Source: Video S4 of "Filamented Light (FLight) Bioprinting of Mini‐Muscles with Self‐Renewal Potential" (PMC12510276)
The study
The authors print small muscle tissues from mouse Pax7-nGFP primary myoblasts in a hydrogel of aligned microfilaments and microchannels (FLight printing). Cells get 7 days in growth medium, then differentiation medium to form myotubes. The authors test what happens after injury with cardiotoxin (CTX), a toxin that damages muscle.

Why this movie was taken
It follows muscle activity in tissues printed in unmodified collagen-fibrinogen (ColFib). In the standard injury protocol, mature tissue (21 days of culture) gets 2 µM CTX for 2 h, then is rinsed and returned to fresh growth medium. No electrical stimulation is mentioned for this movie. Four labelled panels: Pre-CTX (top left), Post-CTX 2hr (top right), 2d (bottom left) and 7d (bottom right). The images are greyscale transmitted light, with no fluorescent marker shown. No clock or scale bar is printed; frame interval and playback speed are not stated. A companion movie shows a gelatin-based gel with similar staging; the caption number points to the ColFib one.

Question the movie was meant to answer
Is there spontaneous movement of the myotubes in each panel, and how do its size and rhythm compare?

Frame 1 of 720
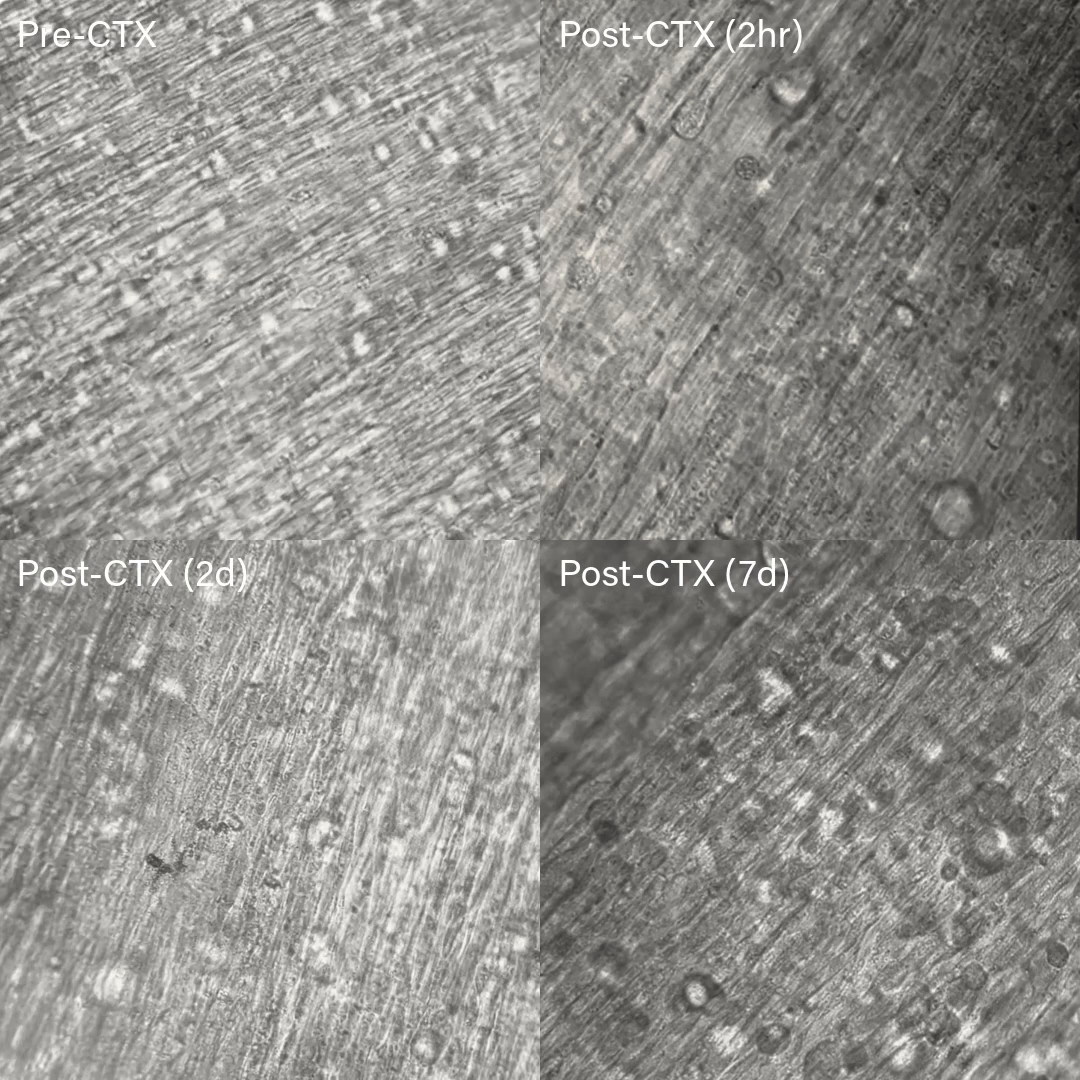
These mini-muscles are built from mouse myoblasts that fuse into long, multinucleated myotubes guided by the aligned ColFib microfilaments. In cultured myotubes generally, spontaneous membrane depolarisation opens calcium release from the sarcoplasmic reticulum, and actin-myosin sarcomeres shorten, so twitching without stimulation reports intact membranes, calcium handling and contractile machinery together. Cardiotoxin attacks the first of these: it disrupts the sarcolemma, and calcium floods in, driving hypercontraction and degeneration. Pax7-positive progenitors often survive and can rebuild fibres. The movie asks whether twitching is lost after the toxin and returns by 7 days.

Before injury, the tissue is densely packed with parallel, continuous strands, consistent with mature myotubes, with rounded bodies scattered among them. Two hours after CTX, the tissue keeps its overall alignment but looks more granular, with swollen, vesicle-filled round cells, probably damaged or dying. At 2 days, granular tracks and dark clumps, possibly debris, lie among the aligned strands. At 7 days, fine aligned strands fill most of the tissue, still mixed with many round cells. Alignment alone does not prove living myotubes, because the gel filaments are aligned too and transmitted light cannot separate them. Contraction cannot be judged from one frame, so function in all four states remains open.

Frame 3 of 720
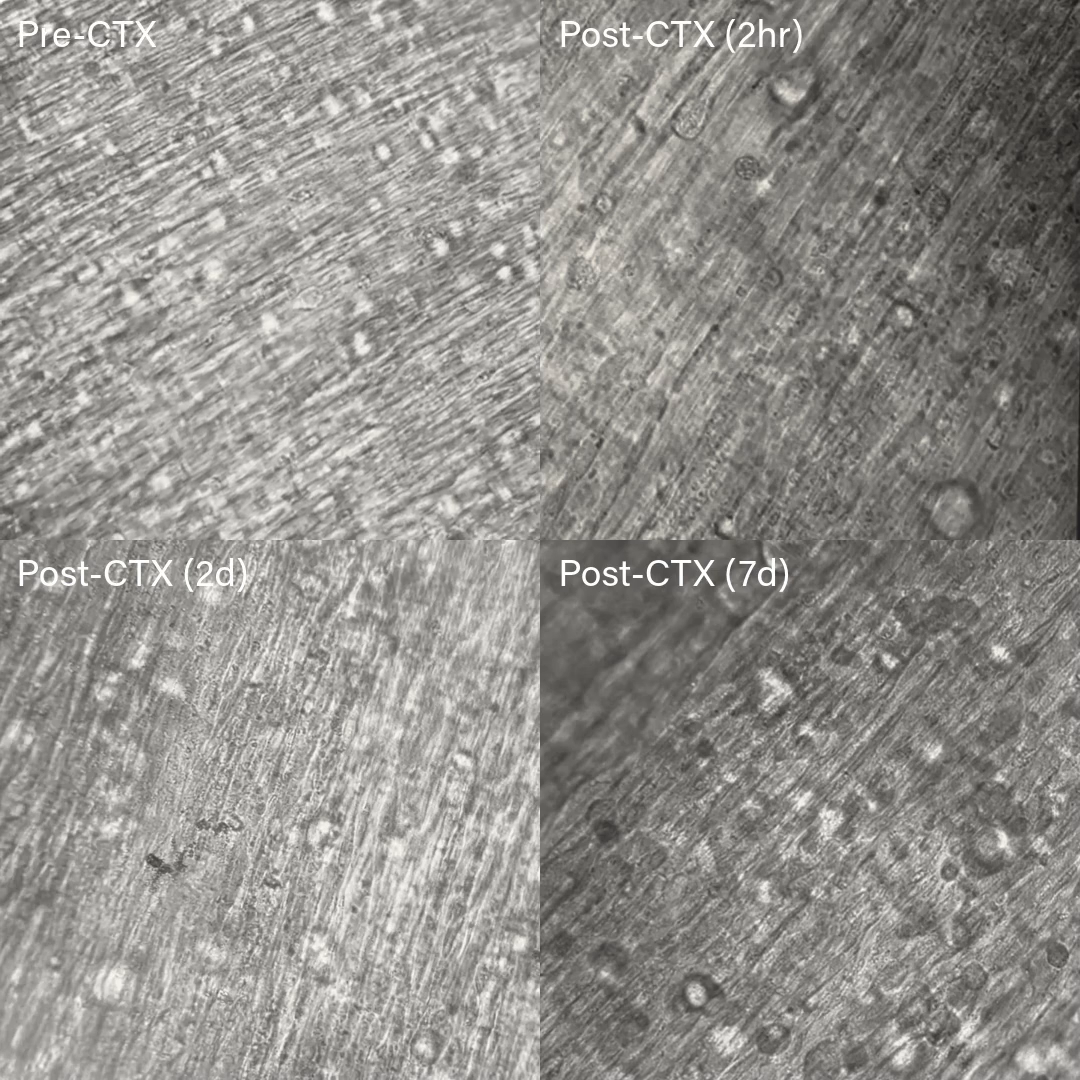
None of the four tissues shows a resolvable contraction over these two frame steps. Before injury, the myotubes keep their alignment, and the rounded bodies among them stay essentially in place. The slight differences there are too small to separate from frame-to-frame variation, so they do not count as a twitch. The tissues at 2 hours, 2 days and 7 days after CTX also hold their strands, round cells and debris in place.

This stillness does not yet show that the myotubes cannot contract. In cultured myotubes generally, spontaneous twitches are brief and separated by rest, while the membrane repolarises and SERCA pumps calcium back into the sarcoplasmic reticulum. The uninjured tissue could simply be between twitches, whereas CTX-damaged myotubes could be still because their membranes have failed. This interval cannot tell those states apart; repeated shortening along the strands, followed by recoil, would.

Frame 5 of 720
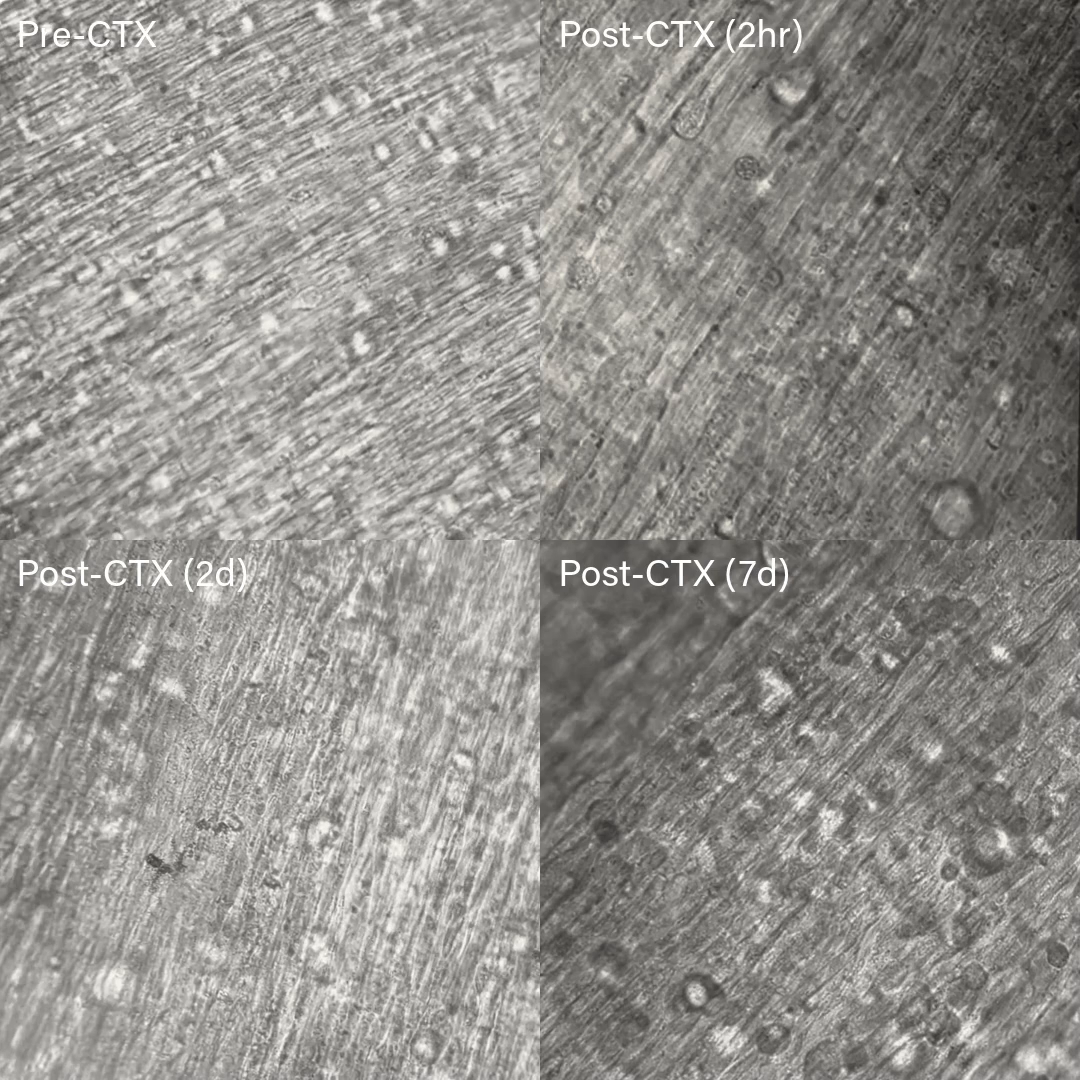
The uninjured myotubes still show no resolvable contraction. The strands in this tissue change slightly in sharpness and fine texture, but the rounded cells among them keep their positions, with no consistent displacement along the fibre axis. A shortening myotube would probably pull its neighbours and attached cells together and then let them recoil. A slight focus or image-quality change explains the texture difference as well as a very weak local twitch would, so I would not call this activity.

At 2 days after CTX, a few neighbouring strands slide along their own axis by about a twentieth of a rounded cell's diameter, while the tissue on either side of them holds still. Movement confined to one group of strands does not look like a stage shift, and would fit a surviving myotube at the end of a weak twitch, but one tiny step cannot show that. The vesicle-filled cells at 2 hours and the round cells at 7 days hold their places. The interval is only a few frames of 720, so rest between twitches remains possible.

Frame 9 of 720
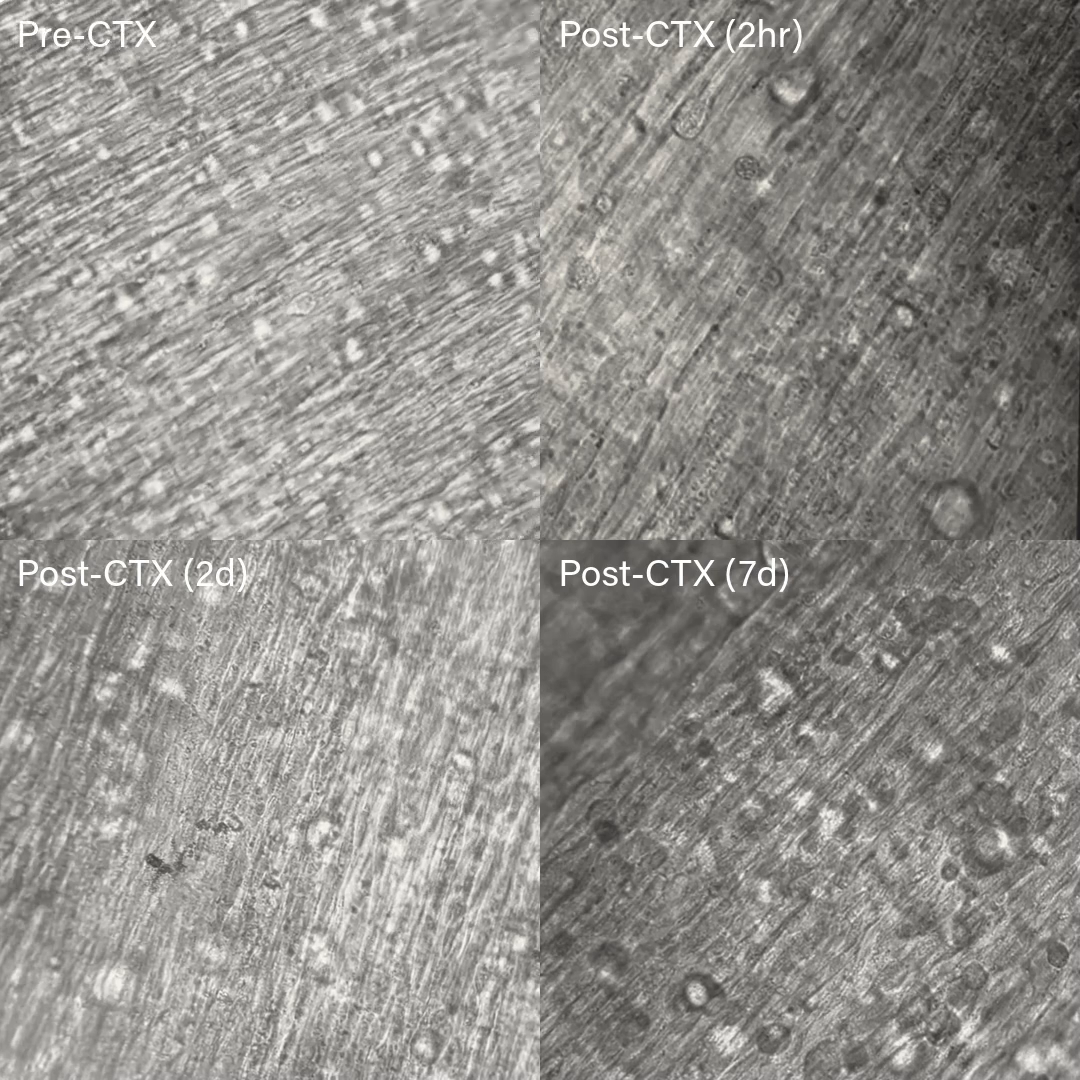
The uninjured tissue makes its first resolvable movement, probably a myotube contraction pulling on the connected tissue. Its rounded cells and neighbouring strands shift together mainly along the fibre axis by roughly two thirds of a rounded cell's diameter; most of the shift happens within about two frames, and they then hold near the new position, with no recoil yet. Calcium-triggered sarcomere shortening in some myotubes would be transmitted this way through neighbouring cells and matrix.

The shift is not quite uniform. Cells at the end of the field that leads into the movement travel less than those behind them, so the tissue in view shortens along the fibres by a little over half a percent. A stage or gel shift would move everything equally, so this favours contraction, although most of the travel is shared by the whole field and could be a pull from myotubes outside it.

At 2 days after CTX, the strands that were sliding finish returning to the line of their still neighbours, which would fit a weak twitch ending. The tissues at 2 hours and 7 days stay still, and this interval is too short to say they have lost contractility.

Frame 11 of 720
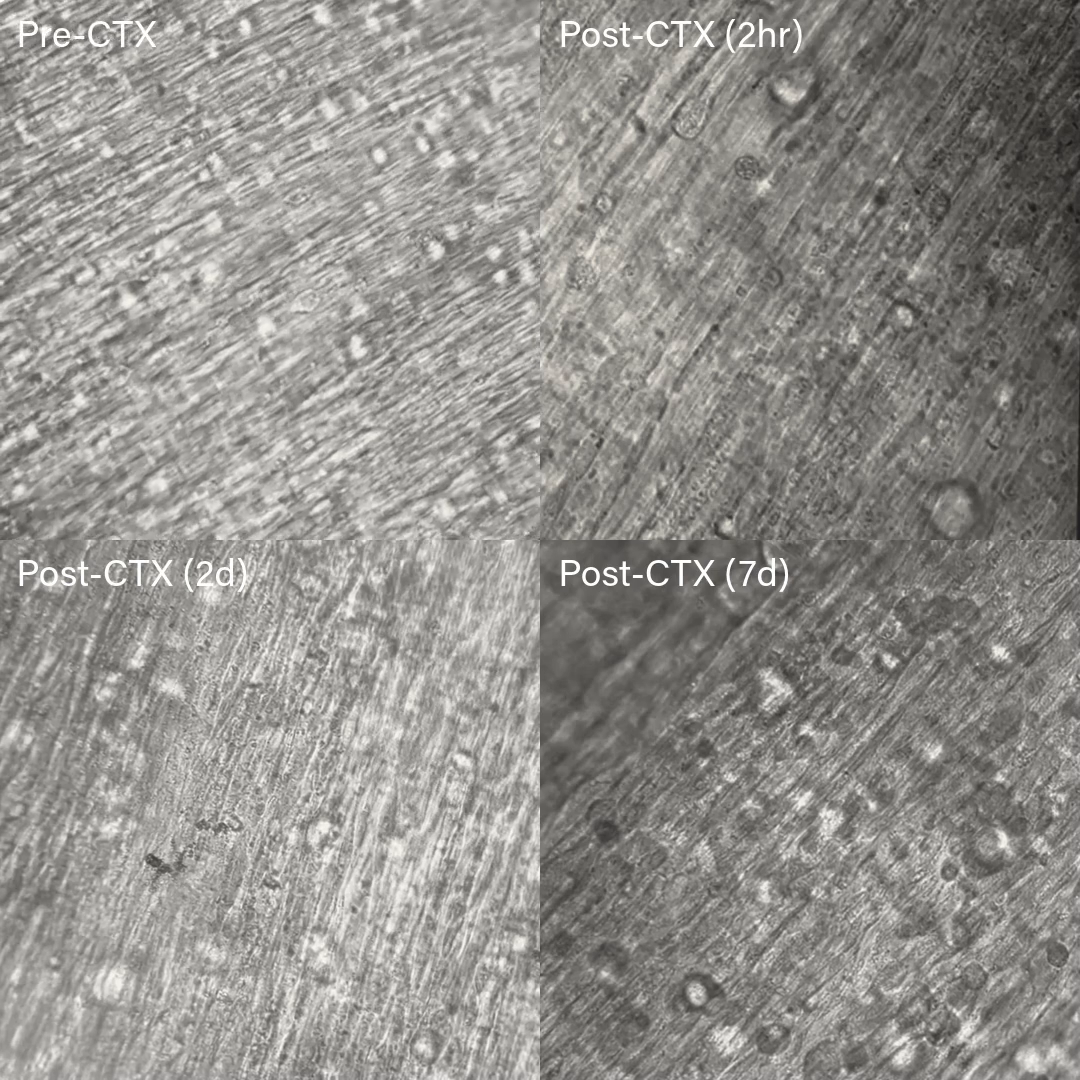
The uninjured tissue is now relaxing. Rounded cells and strands slide back along the fibre axis, opposite to the first shift, and have recovered about half of it. Elastic recoil of the stretched matrix, as SERCA clears calcium and cross-bridges detach, would produce this return. Outward movement followed by reversal makes the first shift a probable twitch rather than a one-way slip of the gel or stage.

The return is slower than the outward movement, as expected when activation is abrupt and calcium clearance takes longer. One excursion does not yet establish a rhythm.

The tissues at 2 hours and 7 days after CTX show no resolvable movement, and the strands that slid at 2 days have come to rest.

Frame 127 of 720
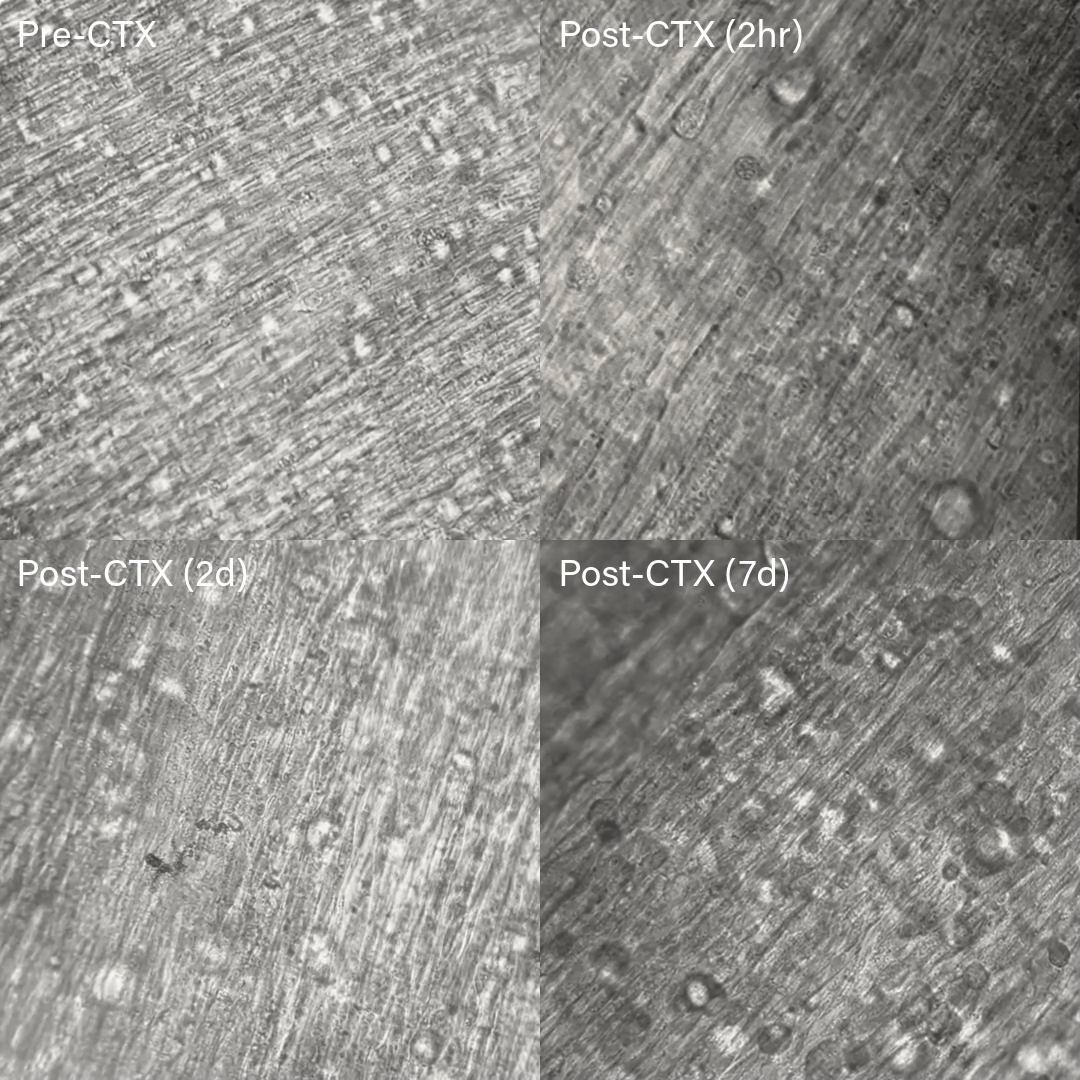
The uninjured myotubes fire several more twitches and then fall silent. After the first, the tissue contracts once more by about frame 19, rests until the early forties, twitches four times to about frame 85, and from about frame 93 stays still through frame 127. Each excursion runs along the fibre axis for about two thirds to three quarters of a rounded cell's diameter, and the cells return close to their frame 1 positions. The strands remain continuous, so this activity causes no visible tearing. Cell outlines look sharper during the silence, probably because nothing is moving, so the finer texture is not new muscle structure.

At 2 days after CTX, the same few strands slide along their axis and back about every 26 frames, by a tenth to a fifth of the uninjured excursion, while tissue at the field's edge barely moves. A second group, on the far side of the dark clumps, also moves, but gradually slips out of step. At 7 days, the flank next to the out-of-focus region makes three quick pulls along its strands, each with a slower return and about a fifth of the uninjured size, while the opposite flank moves much less. Movement this local and fibre-aligned is probably weak twitching of living myotubes, not stage motion. The 2-hour tissue shows none.

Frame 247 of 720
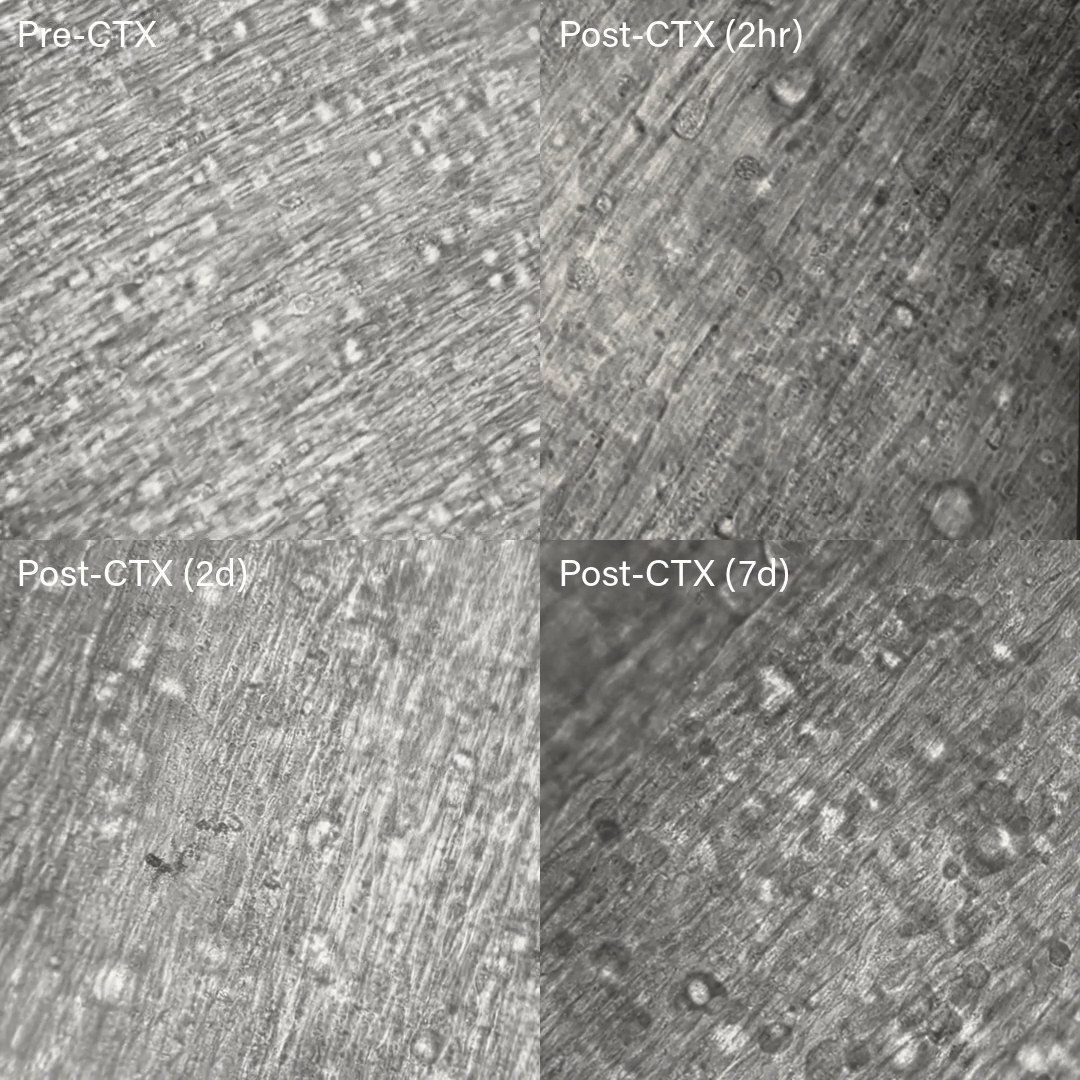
The uninjured tissue ends its silence at about frame 140 and twitches for the rest of the interval, about once every ten frames and sometimes faster. At frame 247 it is relaxing: its rounded cells were near full displacement three or four frames earlier and have slid most of the way back. Near frame 225, twitches come so close together that the cells start outward again before they have returned, so the tissue stays partly shortened. Calcium not fully cleared between activations, or slow viscoelastic recoil of the matrix, could both cause this.

Because the return is unfinished, the cells sit over half a cell diameter from their frame 127 positions. Displacement still differs between the two ends of the field, a shortening of about half a percent. Strands remain continuous; their softer texture belongs to the moving phase, through motion blur or video compression.

At 2 days after CTX, the weak strand movement repeats five times, with the two groups now out of step, as expected of myotubes paced independently. The 7-day flank gives three more small pulls at intervals of about 36 to 42 frames. The 2-hour tissue has no comparable movement.

